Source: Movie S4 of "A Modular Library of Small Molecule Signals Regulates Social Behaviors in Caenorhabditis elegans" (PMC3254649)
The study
The authors look for small molecules made by the nematode C. elegans that act as social signals, test how worms behave towards them, and ask which neurons take part. One of the compounds is icas#3, an indole ascaroside.

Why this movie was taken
It belongs to the calcium imaging of single neurons. A young adult or adult worm is held in an "Olfactory chip" microfluidic device and given 1 µM icas#3 in S-basal buffer; control flow is buffer with the same amount of ethanol. The transgenic line (kyEx2916) expresses the calcium sensor GCaMP2.2b in the AIA interneuron, the main synaptic target of the ASK sensory neuron (green, brighter when calcium rises). The line also carries GFP markers (SL2 GFP and ofm-1::GFP), so not all green signal reports calcium. The paper does not say which object in the frame is AIA. Single panel; camera exposure 300 ms. Frame interval, scale and the frame at which icas#3 arrives are not given, and no clock is printed.

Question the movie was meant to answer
Does calcium signal in the AIA interneuron change when the worm is exposed to icas#3, and if so, how and when?

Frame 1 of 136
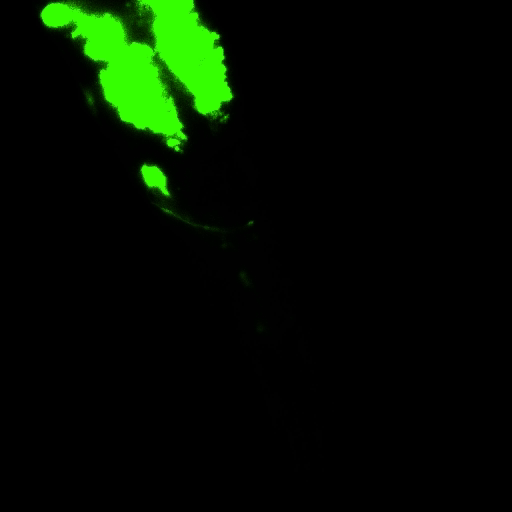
The system is a small chemosensory circuit in the head of an adult worm held in a chip. ASK, whose ciliated ending opens at the nose, senses water-borne chemicals and synapses onto AIA, an interneuron that integrates several sensory inputs and helps set the balance between forward movement and turning. In C. elegans, AIA's cell body sits in the ventral ganglion and sends a neurite into the nerve ring, where most of its synapses lie. The experiment probes whether 1 µM icas#3 at the nose changes AIA calcium, which GCaMP2.2b would report as a change in brightness.

The compact oval cell tapering into a process is probably the AIA soma, and the thin, beaded arc just beyond it is probably its neurite, although their connection is not continuous here. The large, paired, lobed masses are far too big to be neurons; they are probably coelomocytes labelled by ofm-1::GFP, which would place them behind AIA. Gut fluorescence is a less likely alternative. Either way they should not be read as calcium.

The soma is already saturated, likely with calcium-independent SL2 GFP contributing, so a further rise could be hidden there. The neurite is dim and unsaturated, making it the more informative compartment; other work on AIA also measured calcium in the neurite (PMC6894930). This is a starting level only: neither resting calcium nor the stimulus state can be judged from one frame.

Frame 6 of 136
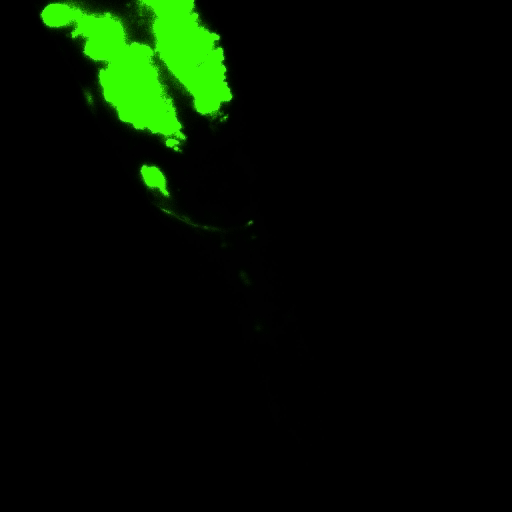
AIA shows no clear calcium change over these first frames. The probable neurite stays dim and thinly beaded; its brighter spots vary slightly, but no brightening or dimming persists or spreads along it. The probable soma remains saturated, so this steadiness says little about calcium there. The neuron and the much larger labelled tissue shift together very slightly, which fits small movements of the restrained worm rather than a response by AIA.

The neurite therefore provides a short, fairly stable reference against which a later sustained change can be judged. This is probably the period before icas#3 arrives, but stimulus timing is not marked. Steady fluorescence also does not mean AIA is silent: constant synaptic input could hold calcium at a steady level, and calcium-independent GFP could mask small fluctuations.

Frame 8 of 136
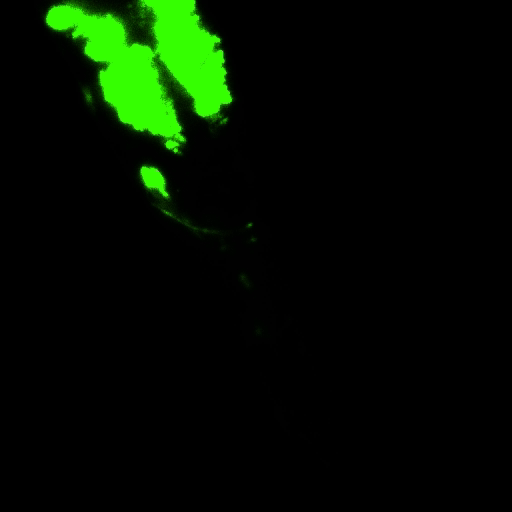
AIA still shows no calcium response. The probable neurite keeps its level within a few percent from frame 6 to frame 8, so there is no sign of inhibition along it. The arc is displaced slightly more than the nearby soma, and the isolated spot beyond it flickers, but a thin process moving a little through focus can do this without any change in calcium. The saturated soma cannot add to this.

What did change is mechanical. The rounded lobe at the far end of the large labelled tissue moves toward its neighbours by more than the rest shifts, so the tissue is deforming slightly rather than only drifting as a block. Weak body-wall muscle contraction or internal movement of the restrained worm probably causes this. It offers no evidence that icas#3 has arrived.

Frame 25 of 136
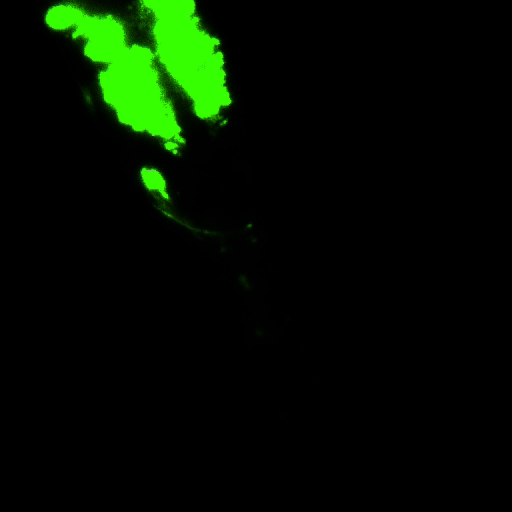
AIA shows no calcium change over this interval. The probable neurite keeps its faint beaded pattern and stays within about a tenth of its starting brightness, near the soma and at the more distant bead alike, which sets how large a later change must be to count. Constant calcium, whether low or held up by steady input, would look like this.

At the end of the saturated soma farthest from its process, a small patch along the edge takes on a different tint by about frame 12, grows until the low twenties and persists to frame 25. Its tint, not just its brightness, differs from the rest of the cell, so it is probably a display or compression artefact in a region already at the limit, and it should not be read as calcium.

The worm completes a small shift toward the nose by about frame 9 and is then almost still. A faint structure flanking the large labelled tissue brightens briefly near frame 14 and the isolated spot beyond the arc does so too, while the neurite hardly changes; slight changes of focus are the simplest explanation.

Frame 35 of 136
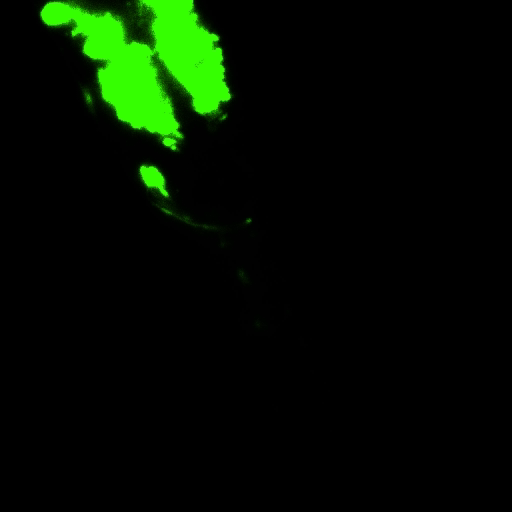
AIA gives no calcium response here that can be separated from movement. The odd patch at the soma's edge persists through most of the interval and fades from about frame 33, just as the soma shifts with its surroundings, as expected of an artefact rather than of calcium in the neuron.

The worm is nearly still until about frame 32, then its tissues move together, away from the nose if the large tissue lies behind AIA, with the far lobe of that tissue and the outer neurite region shifting more than the soma. This probably reflects a weak body-wall muscle contraction or slippage in the chip. The probable neurite's beads rearrange slightly without sustained brightening or dimming along its length.

As the movement starts, the isolated spot beyond the arc brightens by roughly half at frame 34 and the faint structure flanking the large tissue nearly doubles by frame 35, while the neurite between them does not change. Two widely separated structures brightening with motion point to refocusing, so that spot alone cannot report AIA calcium. Nothing yet shows that icas#3 has arrived.

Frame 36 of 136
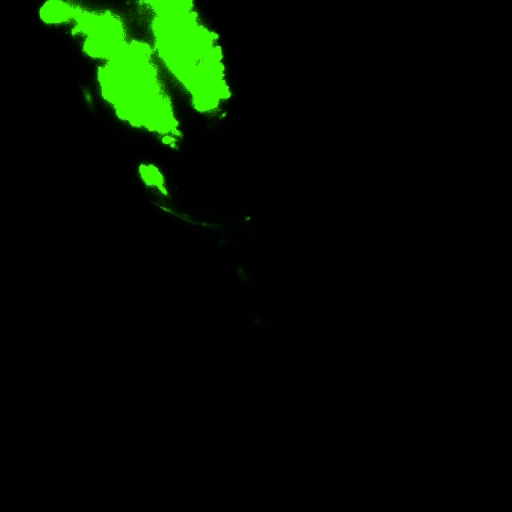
AIA shows no calcium response in this single-frame step; the worm moves instead. The soma, the probable neurite, the large labelled tissue and the faint spots beyond the neurite all shift by a similar small amount in the same direction, toward the large tissue, with little change in their spacing. This differs from the uneven deformation just before. If the large tissue is coelomocytes, it lies posterior to AIA, so the head has probably retracted slightly, through weak body-wall muscle contraction or slippage in the chip.

The neurite keeps its beads and its dim level; it is perhaps marginally fainter, within the earlier flicker. The isolated spot and the faint structure flanking the large tissue lose part of the brightness they had gained as the movement began, again together. A speckled, less-than-saturated patch inside the large tissue becomes more distinct during the same shift. If that tissue carries only calcium-independent GFP, small movements alone can alter such near-saturated areas.

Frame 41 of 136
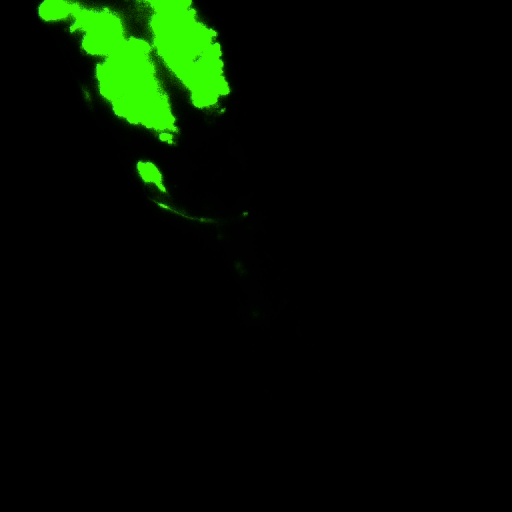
AIA may now show its first calcium rise in the neurite, where GCaMP is still below saturation. The probable neurite is faint through frame 37, brightens at 38 and is clearest at 39, with the region nearest the soma and the more distant bead rising together. It then falls back partly, but remains brighter at frame 41 than at 36. That rise exceeds the earlier flicker, while the faint spots beyond the arc and the structure beside the large tissue do not brighten similarly, which favours a signal within the neurite over a general change in illumination.

If it is calcium, synaptic input to AIA has probably opened calcium channels along the neurite, with clearance starting soon after. The saturated soma can neither confirm nor exclude this. The head is also still drifting toward the large tissue, so the thin process may have moved into sharper focus. Without stimulus timing, spontaneous activity and the start of an icas#3 response remain equally open; persistence or a further rise would strengthen the calcium reading.

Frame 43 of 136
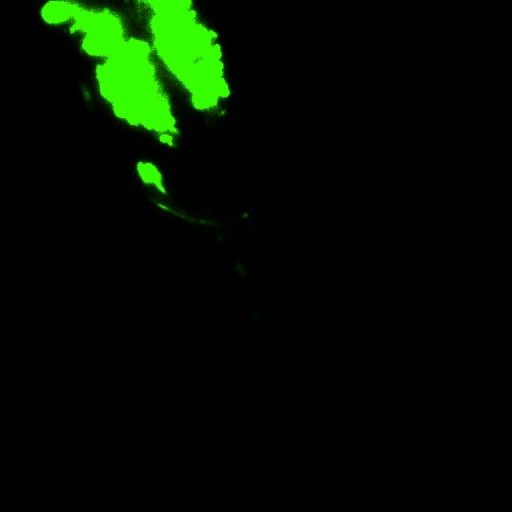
The probable AIA neurite loses more of the brightness it gained around frames 38–39, so the candidate calcium rise was brief and not the start of a sustained response. The stretch nearest the soma and the more distant bead both fade slightly by frame 42, when the worm has barely moved, and again by frame 43, when the neurite is close to its resting level. If the rise was calcium, pumps and exchangers are probably clearing it as the drive to open channels wanes, although GCaMP's own unbinding also shapes such a decline.

The second step is weaker evidence. At frame 43 the large labelled tissue, neurite and faint spots beyond it shift in the nose direction, if that tissue lies posterior to AIA, while the soma shifts less. A small bright spot beside the large tissue, outside AIA, dims in the same frame, so refocusing probably contributes. The saturated soma remains uninformative. A spontaneous fluctuation or movement now seems likelier than an onset of sustained icas#3-evoked activity, but stimulus timing is still unknown.

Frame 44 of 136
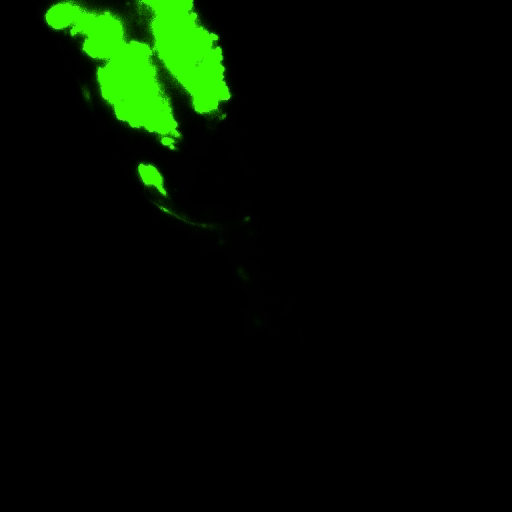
AIA shows no new calcium response here; the head is moving instead. The large labelled tissue, soma, probable neurite and spots beyond it all continue the shift that began at frame 43, toward the nose if the large tissue lies posterior to AIA. The movement is uneven: the soma moves least, the neurite further, and the faintest, most distant spots furthest, so the tissue ahead of AIA is lengthening slightly. This opposes the retraction seen at frame 36, and probably reflects body-wall muscle relaxing or the head pushing forward in the chip.

The neurite looks marginally thinner and fainter, and the more distant bead also dims, but the change is only a few percent. The faint spots beyond the arc weaken by a similar amount and the small spot by the large tissue blurs, so refocusing explains this more simply than falling calcium in AIA. The speckled patch inside the large tissue also shrinks during the shift, again showing how movement alone alters near-saturated areas. Nothing here marks the arrival of icas#3.

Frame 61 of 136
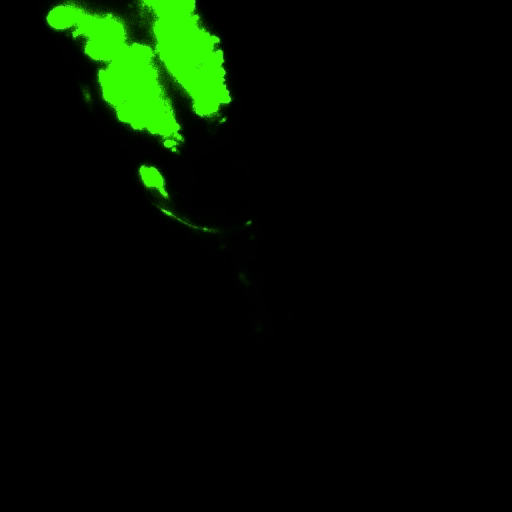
AIA probably shows a calcium rise in its neurite near the end of this interval, and the case is better than at frames 38–39 because the head is still. The neurite stays dim apart from a small, short swell around frames 50–51, then brightens by about half in a single frame, between 59 and 60, along most of its visible length, and holds that level at 61. Every tracked part of the worm moves hardly at all from frame 58 to 61, having made its small noseward shift (if the large tissue lies posterior to AIA) by about frame 46. The fainter spots ahead of AIA do not brighten, so a change in illumination is unlikely.

The isolated spot just beyond the arc also brightens, though more gradually, from about frame 58. The faint structure flanking the large tissue brightens too, but earlier, peaking at 59 and already falling as the neurite rises. A slight change in depth may therefore contribute, without explaining the neurite's abrupt step.

If the step is calcium, depolarization is probably opening calcium channels along the process. The saturated soma cannot confirm this. Whether icas#3 or spontaneous activity drives the rise is unknown; persistence over the next frames would distinguish a sustained response from another brief fluctuation.

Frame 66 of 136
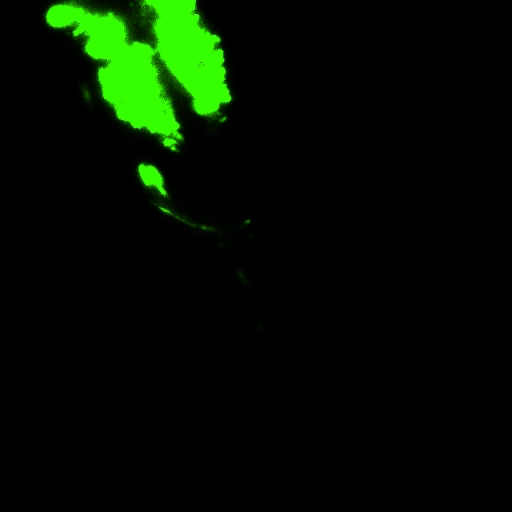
The probable AIA neurite loses nearly all the brightness it had gained by frames 60–61, so this second candidate calcium rise is also brief. The process still looks bright at frame 62, then the stretch nearest the soma and the more distant bead fade steadily to about the resting level at frame 65. The isolated spot beyond the arc fades with them, which is compatible with its being a further stretch of the same neurite. Most of the fall, through frame 64, happens while the head is still, so AIA's pumps and exchangers are probably clearing calcium as channel opening wanes, with GCaMP unbinding shaping the decline.

At frame 66 the neurite brightens again by about a fifth, which could be a new calcium entry or only flicker. The soma, neurite and large tissue start to shift together at frames 65–66, in the retraction direction if that tissue lies posterior to AIA. The small spot beside the tissue, outside AIA, dims somewhat, so focus is changing too. The fade weakens the case for a sustained icas#3 response beginning at frame 60; a small spontaneous fluctuation remains possible.

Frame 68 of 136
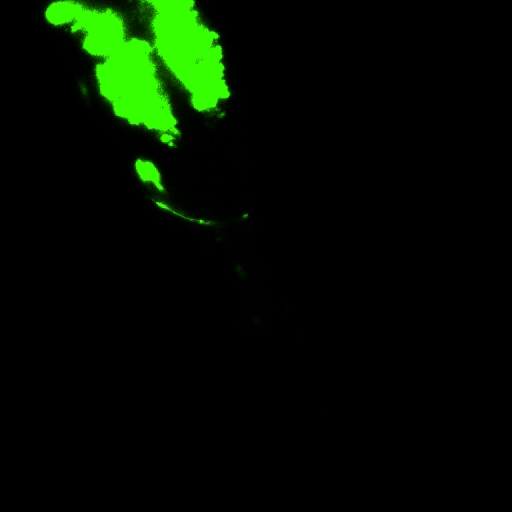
AIA probably shows a renewed calcium rise in its neurite, stronger than the one that faded by frame 65. It began weakly at frame 66; the stretch nearest the soma brightens and widens at frame 67, and by frame 68 the process is about twice as bright as at rest and more continuous out to the more distant bead. If this is calcium, depolarization is probably reopening calcium channels along the neurite faster than pumps and exchangers clear the ion. Since the neurite had returned almost to rest at 65, this looks like a second entry rather than a continuation of the first.

The head also retracts, if the large tissue lies posterior to AIA, with the neurite moving slightly more than that tissue, so refocusing could contribute. However, the small spot beside the tissue, outside AIA, dims, and the faint spots ahead do not brighten, arguing against a general illumination change. The isolated spot beyond the arc lags at frame 67 but brightens at 68, so it does join the rise. The soma stays saturated. The role of icas#3 remains undetermined.

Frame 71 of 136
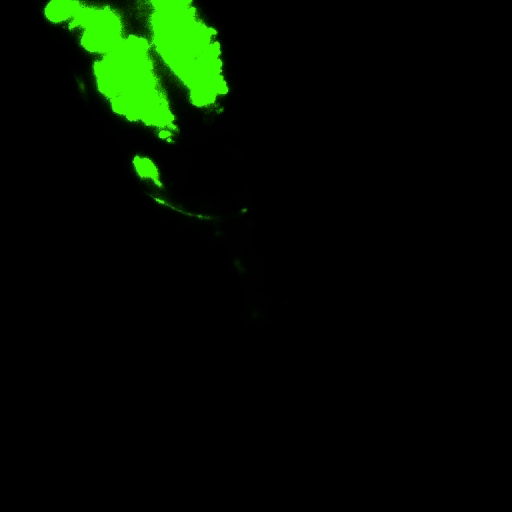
The probable AIA neurite loses more than half of the brightness it gained at frames 67–68, but it does not return to rest: at frame 71 it is still about 40% brighter than in the quiet early part of the movie. The fading is steady from frame 69, and the process is thinner by 71, when the more distant bead has lost much of its contrast. If calcium had risen, AIA's pumps and exchangers are probably now outpacing entry as depolarization wanes, with some calcium, or some bound GCaMP, left over. The earlier rises at 39 and 60 ended nearer to rest, so a period of raised activity could be beginning, although one partial decay is thin evidence.

The head keeps retracting if the large tissue lies posterior to AIA, with the tissue ahead of AIA moving slightly further than the soma. Loss of focus could therefore thin the neurite. Against that as the whole explanation, the small spots beside the large tissue and the isolated spot beyond the arc dim little, although they may lie at other depths. The soma stays saturated, and nothing marks stimulus arrival.

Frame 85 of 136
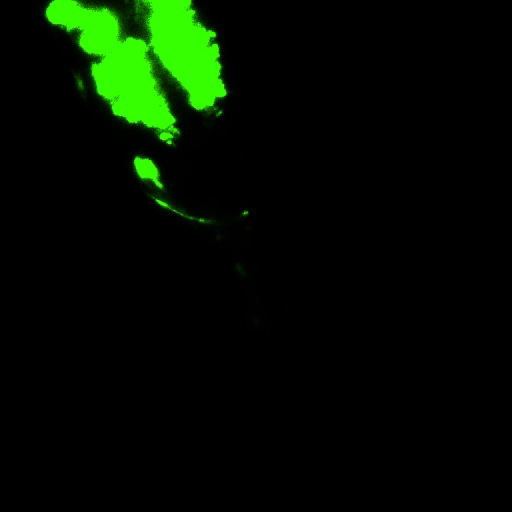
AIA probably raises calcium in its neurite again, more strongly than before. The neurite doubles in brightness between frames 72 and 74, to about 2.7 times its resting level, from near the soma to the more distant bead, and the isolated spot beyond the arc doubles with it. The retraction is ending and the head moves only slightly over these frames, while the structure flanking the large tissue and the small spots beside it barely change, so focus is a poor explanation. Depolarization is probably reopening calcium channels along the process.

The signal then falls only partly. It is still about twice resting at frame 77, recovers a little around 80, and fades to a trough near 84 that remains roughly 1.7 times resting, above the trough at frame 72. AIA therefore stays raised through the whole interval, which fits repeated entry before clearance is complete, or a maintained drive with fluctuations on top.

The later fading coincides with a noseward shift, if the large tissue lies posterior to AIA, in which the neurite moves further than the soma. The flanking structure brightens at 82–84 as the neurite dims, so focus is changing and may contribute. Whether icas#3 drives this raised period is unknown, and the soma is still saturated.

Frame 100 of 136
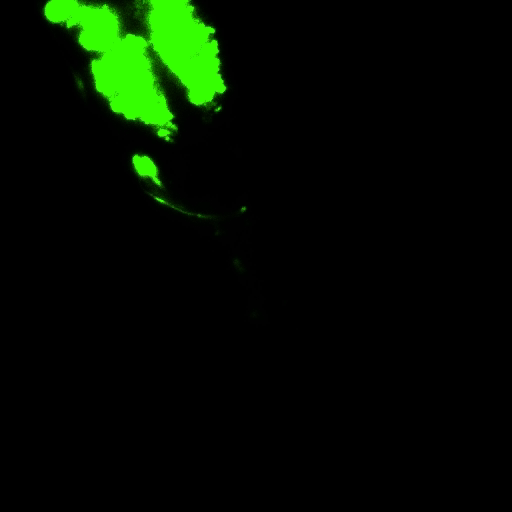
AIA probably undergoes its clearest calcium transient so far, rising fast and falling slowly. Between frames 85 and 87 the neurite roughly doubles again, to about 3.6 times its resting level, and thickens from near the soma out to the more distant bead; the isolated spot beyond the arc brightens in proportion, supporting the idea that it belongs to the same process. The soma and large tissue stay almost still and the small spots beside that tissue barely change, so movement is a poor explanation. Depolarization has probably opened calcium channels along the neurite, on top of calcium still raised from the previous rise.

The signal holds at frame 88, has partly fallen by 90, before appreciable drift, and drops to about half its peak by 95–97. This shape fits brief calcium entry followed by slower clearance and GCaMP unbinding. By frame 100 the neurite is dimmer than at 85 and only about 30% above rest. Slow retraction brings new unsaturated specks in the large tissue, so focus may add to this late loss, but the small spot beside that tissue holds or brightens, so general bleaching does not explain it. The raised period that began at about frame 67 is thus close to ending. Whether icas#3 triggered it remains unknown.

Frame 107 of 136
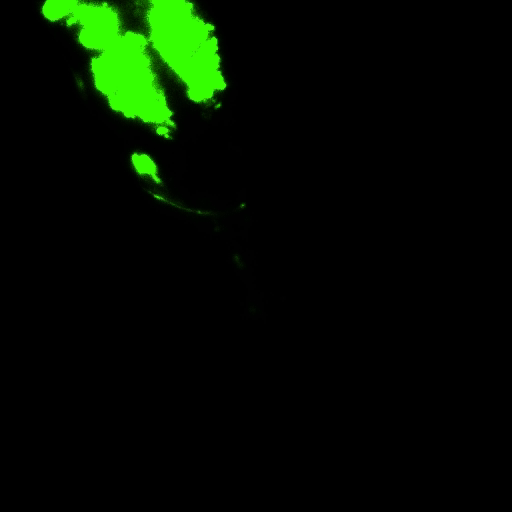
The probable AIA neurite goes on dimming, then recovers slightly, so calcium has probably fallen to a low level after the transient at frame 87 without settling completely. The stretch near the soma and the more distant bead weaken gradually to their faintest at about frame 105, slightly below the level of the quiet early frames, and the isolated spot beyond the arc weakens too. Both parts of the neurite regain some contrast at 106–107 but stay slightly below their frame 100 level. Pumps and exchangers have probably removed most of the extra calcium, and a weak input may be starting to raise it again.

The decline coincides with slow retraction, if the large tissue lies posterior to AIA; the neurite moves further than the soma, so the tissue ahead of AIA is being compressed and lost focus could explain part of the dimming. The recovery comes with little further movement, but it is close in size to earlier flicker, so it is not yet a new transient. The soma remains saturated, and no icas#3 arrival can be identified.

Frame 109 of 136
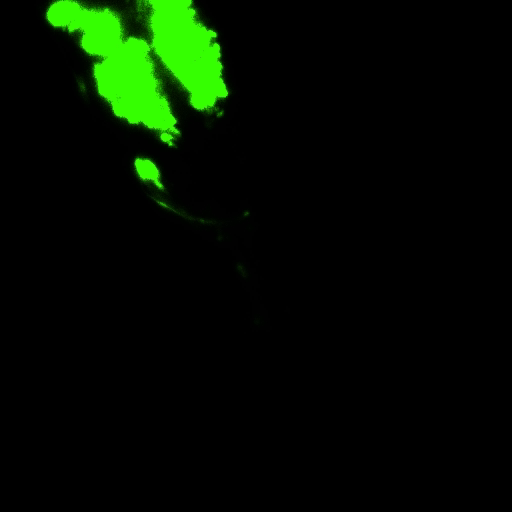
AIA shows no calcium change here that can be separated from movement, because the head abruptly reverses its slow retraction. Over two frames everything shifts toward the nose, if the large tissue lies posterior to AIA. The soma moves least, closing slightly on the large tissue, while the neurite moves further and the faintest spots ahead move furthest. The tissue ahead of AIA is therefore lengthening, undoing the earlier compression, probably as body-wall muscle relaxes or the worm pushes forward in the chip.

The neurite blurs and dims at frame 108, then the stretch near the soma sharpens somewhat at 109, while the distant bead stays weak. The isolated spot beyond the arc and a small spot beside the large tissue, outside AIA, also lose brightness. Motion during the exposure and refocusing explain this more simply than calcium clearance. The slight recovery at 106–107 did not grow into a transient, which weakens the idea of renewed input. The soma remains saturated, and nothing marks icas#3 arrival.

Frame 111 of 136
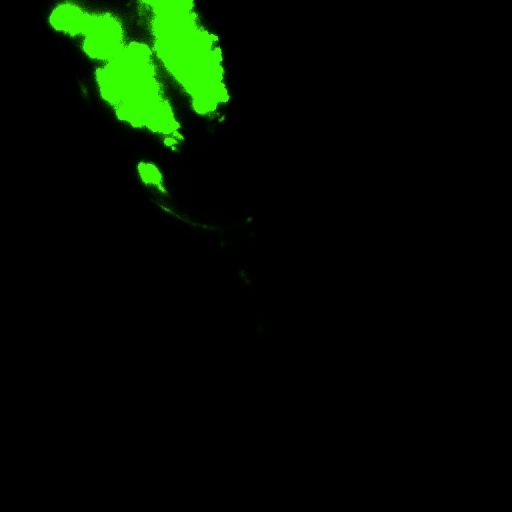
AIA shows no calcium rise as the head keeps extending toward the nose, if the large tissue lies posterior to AIA. The movement now involves more of the worm: the soma travels about as far as the large tissue instead of lagging behind it, while the neurite moves further and the faint spots ahead furthest. The tissue in front of AIA is therefore still lengthening, probably as body-wall muscle relaxes or the worm pushes forward in the chip.

The probable neurite weakens slightly along the stretch near the soma by frame 111, and the isolated spot beyond the arc remains weak. The small bright spots beside the large tissue keep most of their brightness, so a modest fall in AIA calcium is possible. However, the thin process is moving more than those spots and may lie at another depth, making refocusing the simpler explanation. The saturated soma cannot decide between them, and icas#3 arrival remains unidentifiable.

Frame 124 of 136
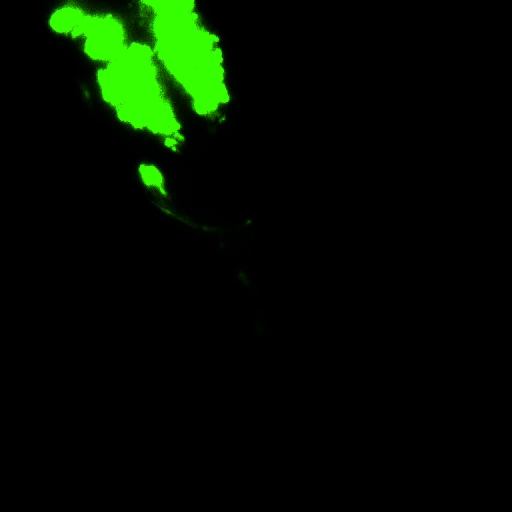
AIA may have another, much smaller calcium rise here, but focus explains it about as well. The neurite begins to brighten at frame 114, peaks at 115 about half again above its frame 111 level, from near the soma to the more distant bead, and the isolated spot beyond the arc rises and falls with it. In size the rise is only about a quarter of the one at frame 87. The signal is weaker at 117, low by 120 and dimmer at 124 than at 111, a course that calcium clearance and GCaMP unbinding would give.

However, the faint structure flanking the large tissue, outside the neurite, nearly doubles at the same time, peaks in the same frame and fades alongside it. The same structure and the isolated spot brightened together at frame 34 with no rise in the neurite. The head is finishing its extension as this happens, so a brief change in depth could produce the whole event, even though the small spots beside the tissue stay steady and the worm is almost still through the decline.

In other work ASK is active at rest and inhibited by pheromones, and glutamatergic sensory neurons tonically inhibit AIA (PMC6894930), so icas#3 could release AIA from inhibition. Without stimulus timing nothing here tests that. The soma remains saturated.

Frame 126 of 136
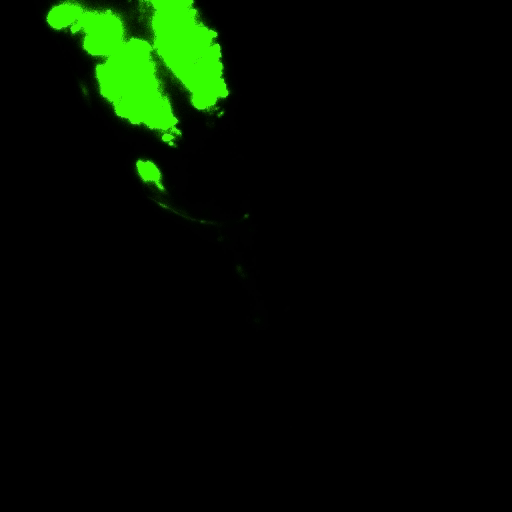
AIA shows no calcium change here that stands clear of movement, because the head is retracting again, if the large tissue lies posterior to AIA. The retraction proceeds through both frames. The soma and the large tissue shift by about the same amount, the neurite region slightly further and the faintest spots ahead furthest. The tissue in front of AIA is therefore shortening, reversing the earlier extension, probably through weak body-wall muscle contraction or slippage in the chip.

The probable neurite becomes slightly thinner and sharper, and its more distant bead gains a little contrast, but its total brightness hardly changes. A new calcium entry could begin this way, but the earlier stronger transients thickened the process as well as brightening it. A small spot beside the large tissue, outside AIA, also looks crisper, and unsaturated specks within that tissue increase, so refocusing is the simpler explanation. The soma remains saturated. A clear rise once the head settles would favour renewed AIA activity; icas#3 arrival remains unidentifiable.

